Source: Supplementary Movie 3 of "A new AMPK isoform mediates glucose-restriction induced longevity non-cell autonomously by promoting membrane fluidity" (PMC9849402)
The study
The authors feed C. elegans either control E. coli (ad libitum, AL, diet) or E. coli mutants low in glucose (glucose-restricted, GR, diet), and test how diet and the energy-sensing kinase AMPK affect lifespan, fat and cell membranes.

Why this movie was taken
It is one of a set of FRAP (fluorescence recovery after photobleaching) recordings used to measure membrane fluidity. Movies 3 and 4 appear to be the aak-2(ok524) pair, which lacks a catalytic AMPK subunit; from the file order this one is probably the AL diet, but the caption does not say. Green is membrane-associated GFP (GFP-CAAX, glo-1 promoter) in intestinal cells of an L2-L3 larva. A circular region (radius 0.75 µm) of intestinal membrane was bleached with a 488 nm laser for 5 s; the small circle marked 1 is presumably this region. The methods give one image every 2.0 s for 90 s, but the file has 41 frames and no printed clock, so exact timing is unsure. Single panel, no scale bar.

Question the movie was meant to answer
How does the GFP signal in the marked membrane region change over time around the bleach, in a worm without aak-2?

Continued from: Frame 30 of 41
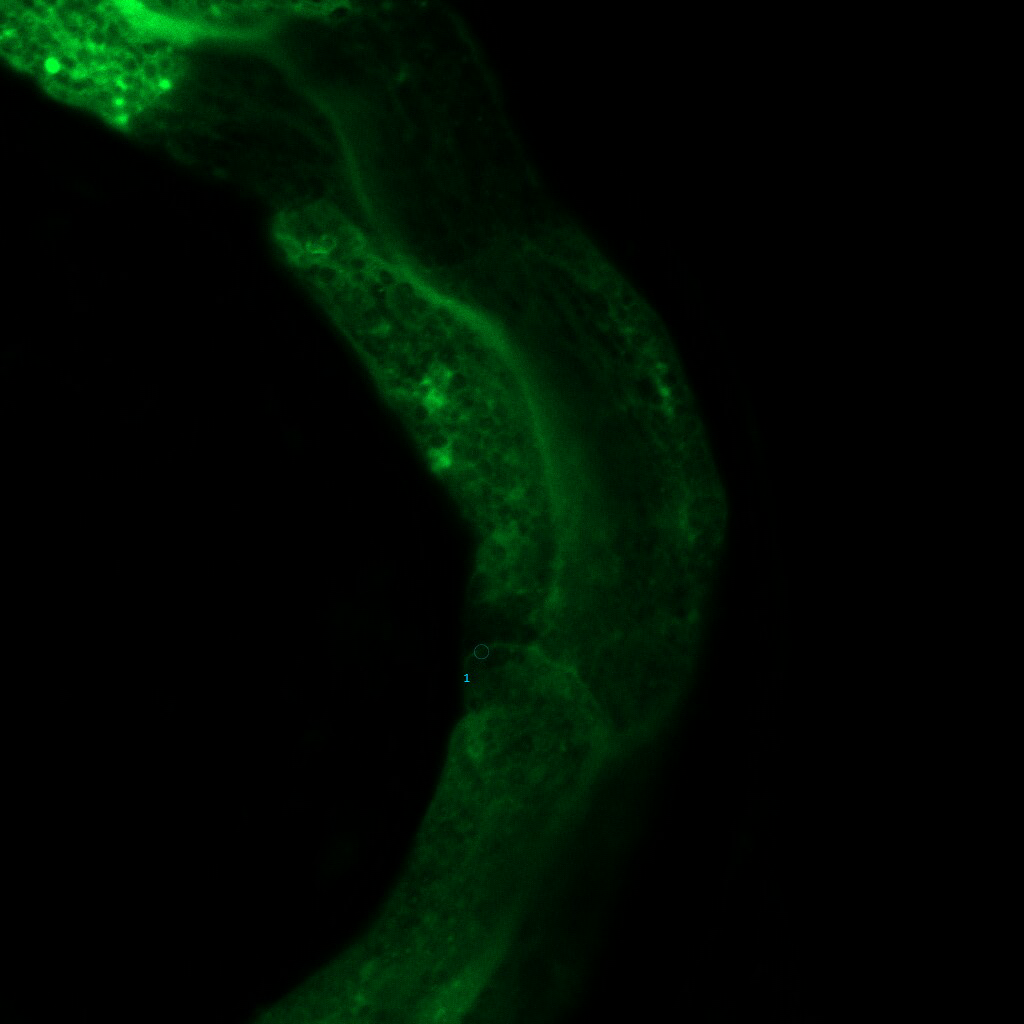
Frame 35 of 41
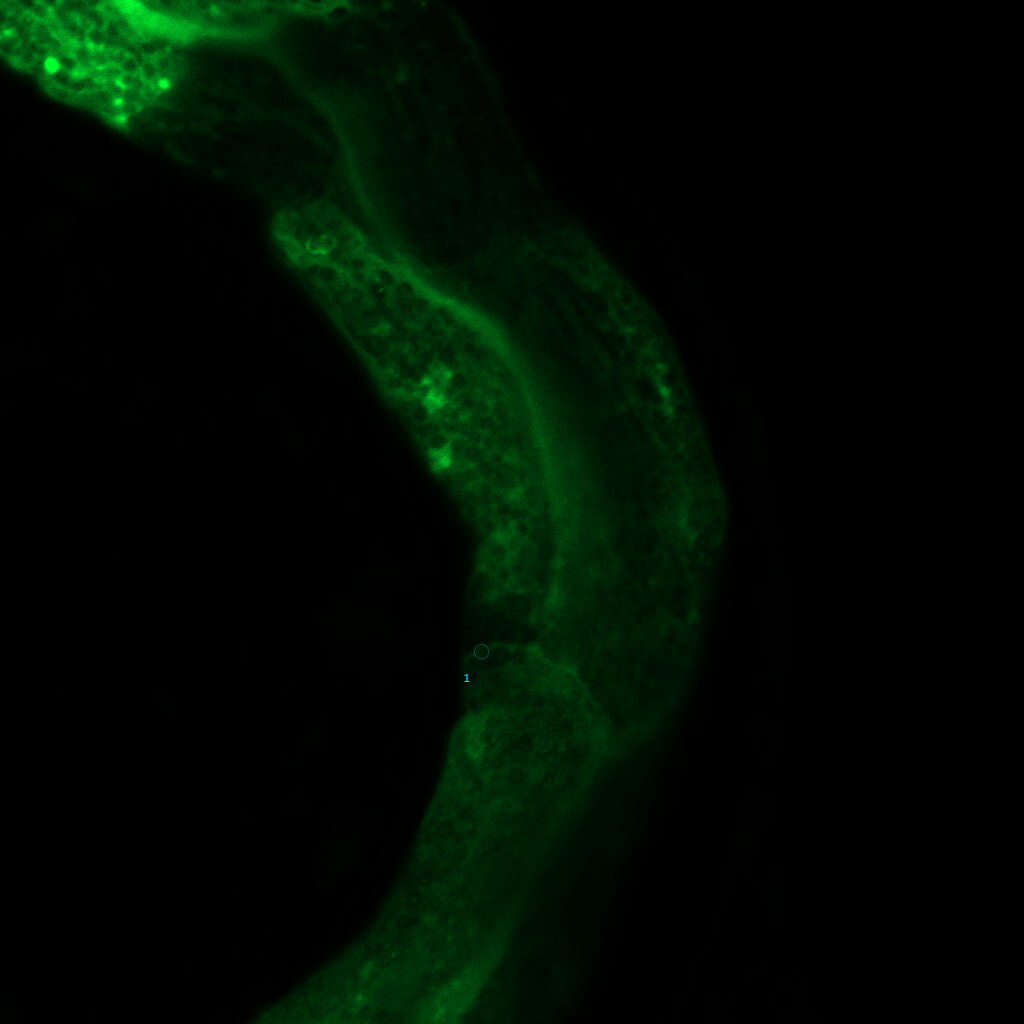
Recovery is now slow enough to look like a plateau, but it has not quite stopped. In raw signal the marked circle gains only about 1%, to 33 to 34% of its pre-bleach level about 60 s after the bleach, at 2 s per frame. Because imaging is dimming the whole tissue meanwhile, the corrected level still edges up, to about 37 to 43%. New synthesis could not help on this timescale, because GFP takes minutes or longer to be made and mature. Any further refilling must therefore come from label already in these two cells.

The apical seam remains brighter than the refilled border. In other epithelia, apical junctions block mainly outer-leaflet lipids, so an inner-leaflet anchor might still pass. The seam's brightness could simply reflect membrane folded into microvilli, so it need not mean a large supply is being held back. The incomplete recovery could thus reflect local label lost to the wide bleach, slow diffusion over several micrometres, an immobile fraction, or a mixture, and this recording cannot fully separate them.

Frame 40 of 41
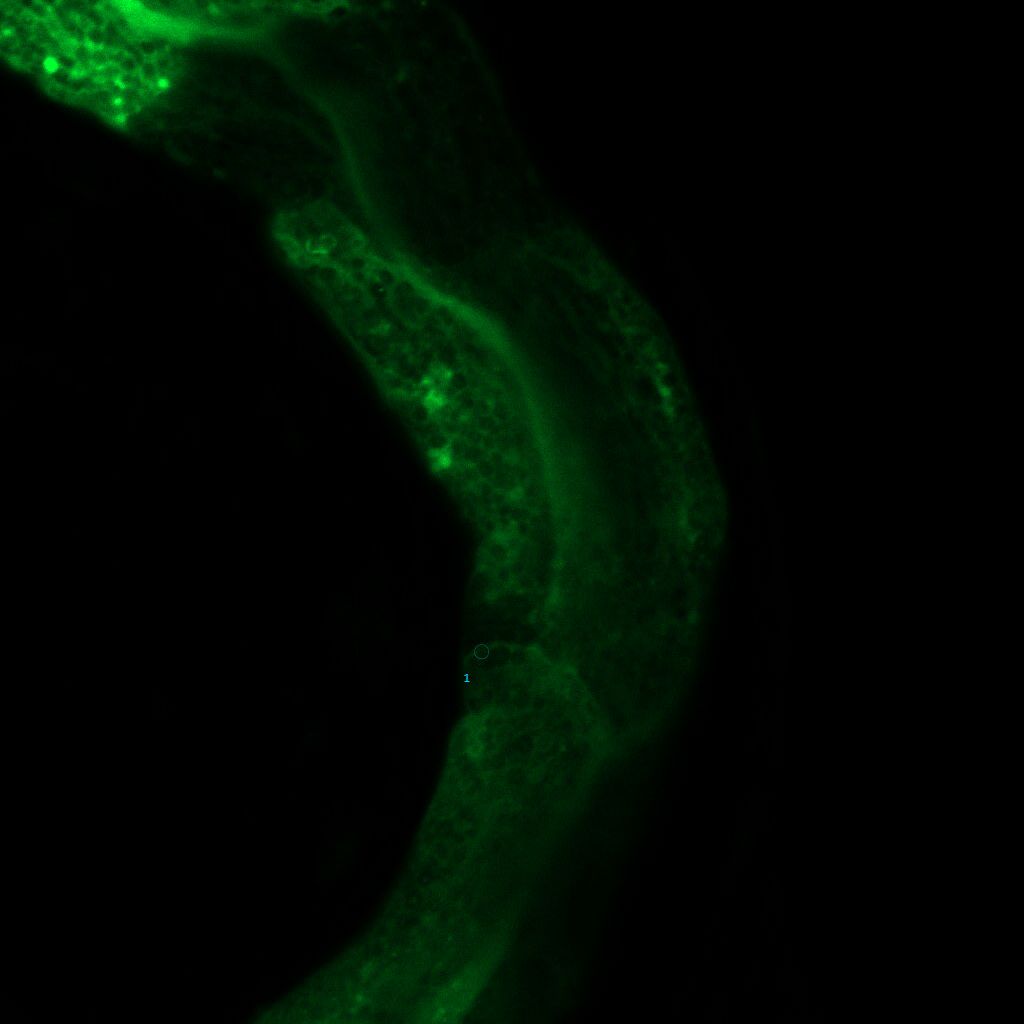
The bleached membrane ends the recording only partly refilled and still gaining slightly. The marked circle stands at about 35% of its pre-bleach signal about 70 s after the bleach, at 2 s per frame, or about 40 to 46% after allowing for label lost to imaging. GFP-CAAX traces a thin border from the midline junction to the circle. The upper cell's wedge keeps its clear inner edge, as it had before the bleach, while round compartments deeper in that cell look more sharply outlined, through organelle movement, focus drift, or loss of diffuse label around them.

Over the whole movie, this aak-2 worm lost signal several micrometres beyond the circle, made half of its final gain within about 20 s, and then slowed steadily without a clear stop. Some label is therefore mobile without AAK-2, probably by sliding in the plasma membrane. After correction, diffusion into a wide bleach with a coefficient near 0.2 µm²/s describes the curve about as well as an exponential that levels off near one half, so an immobile fraction is possible but not required. The speed and extent of recovery say little about AMPK's role until compared with wild-type worms and the other diet.

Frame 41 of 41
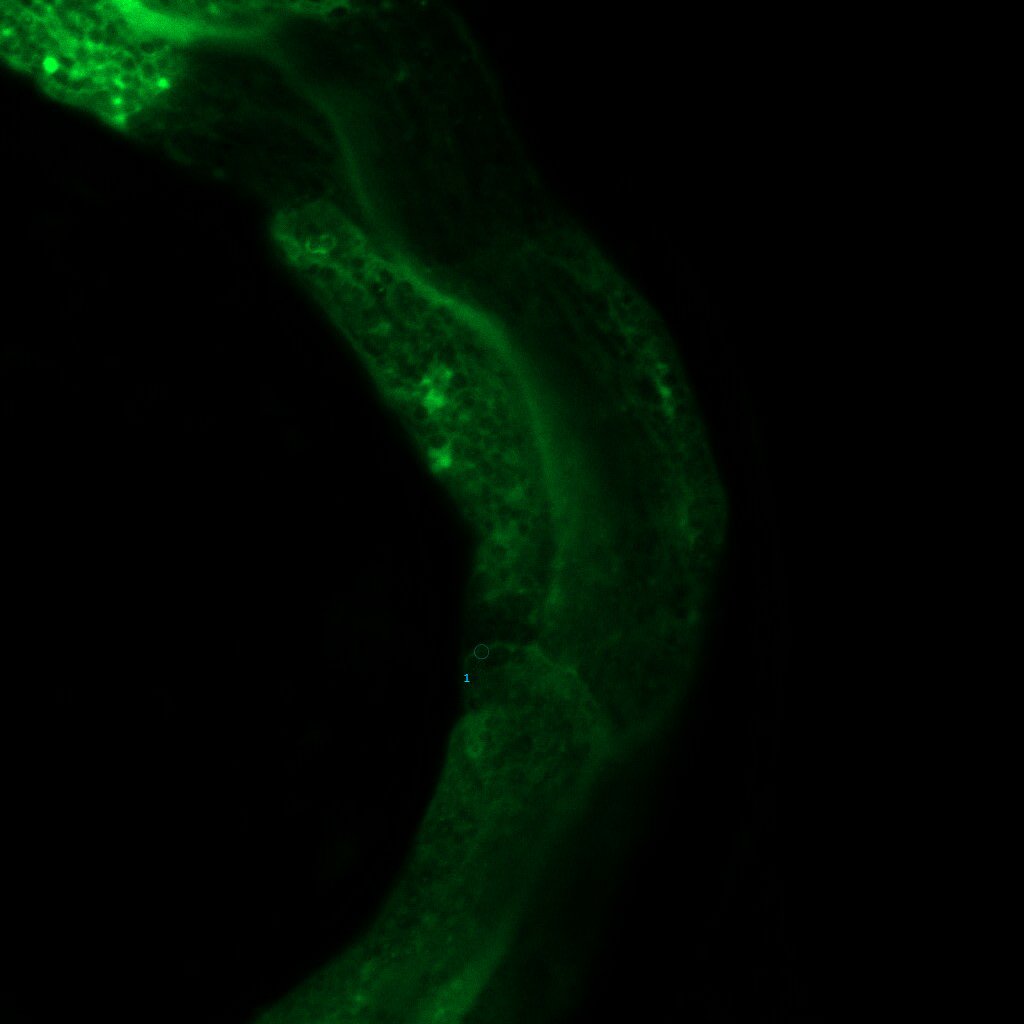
The GFP-CAAX pattern does not measurably change in this last frame. The circle, the refilled border and the unbleached stretch beyond the midline junction all stay within the flicker between neighbouring frames, as expected when recovery is so slow that a single 2 s step adds almost nothing.

The gut cells therefore end with a gradient of label still in place along the border, at roughly 40% of its former signal beside the circle and about 55% at the junction, which had kept more than three quarters just after the bleach. The outer end has risen while the junction end has fallen, so the two are converging. That is the clearest sign in this aak-2 worm that label redistributes along the membrane, although imaging loss accounts for part of the fall. The upper cell's wedge is still dark, but it began dim and gives no separate measure of mixing. None of this shows whether AMPK loss changes fluidity.

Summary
The intestinal cells carry GFP-CAAX on plasma and internal membranes, where mobile molecules can replace bleached ones. Times assume 2 s per frame. In frames 1–4 the outer cell border was labelled and intact. By frame 5 the laser had left about 3% of the signal in the circle, with half lost about 4.5 µm away in both neighbouring cells. The circle then rose to about 13% of its starting signal by 10 s (frame 10), 22% by 20 s, 26% by 30 s and 35% by 72 s, while the border reappeared as a thin arch. Tissue far from the bleach meanwhile faded by about 11 to 22% over the movie through imaging, so the corrected final level is about 40 to 46%. Recovery slowed steadily but reached no clear plateau. The outer border gained while the unbleached border near the midline junction lost more than distant tissue did, which fits lateral diffusion, with possible help from interior pools.

The upper cell's dark wedge was dim, with the same inner limit, before the bleach, so it is not evidence for poor internal mixing.

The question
The movie answers this partly. In this aak-2 worm, signal in the marked membrane is strong before the bleach, almost lost in frame 5, makes half of its final gain by about frame 15 (20 s), and is still rising slightly at the end. Recovery is incomplete, and some GFP-CAAX is mobile. A single exponential gives a time constant of about 31 to 38 s, depending on the reference used for imaging loss. Diffusion into the wide bleach at about 0.2 µm²/s fits similarly well with one of the corrections, so no firm mobile fraction follows. The bleach extends far beyond the circle, interior signal contributes, and the frame interval is uncertain. In the study's Movies 1, 2 and 4 the marked spot refilled faster (time constants roughly 12, 10 and 23 s) and further (about 60, 78 and 55%). Those are single worms, their genotypes and diets are not stated here, and the starting membranes differ. They therefore cannot show whether losing AAK-2 changes membrane fluidity.

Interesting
The upper cell has a dim zone about 3 µm wide beside the border before the bleach, at about 55% of the interior signal farther in. It could be an organelle-poor region, a compartment excluding label, part of a differently labelled cell, or an earlier bleach. The zone is clear, but its cause is unknown. Organelle markers and z-stacks in unbleached worms would test this.

The unbleached border beyond the junction falls by about 29% between frames 5 and 41, against about 10 to 18% in distant tissue. The lower cell's membrane may extend along both stretches and so donate label, but uneven imaging bleaching or focus drift is a real alternative. Confidence is moderate. Repeating the imaging without the spot bleach, or labelling only one neighbour, would separate these.

Dark round compartments in the upper cell near the wedge look more sharply outlined late in the movie. Average label there falls by about a quarter after the bleach while its fine texture hardly weakens, so the outlines may sharpen because diffuse, mobile label drains or bleaches away and leaves label fixed on organelles. Focus drift is a serious alternative. Confidence is low. Time-lapse z-stacks with lipid-droplet and lysosome markers, with and without the bleach, would test it.

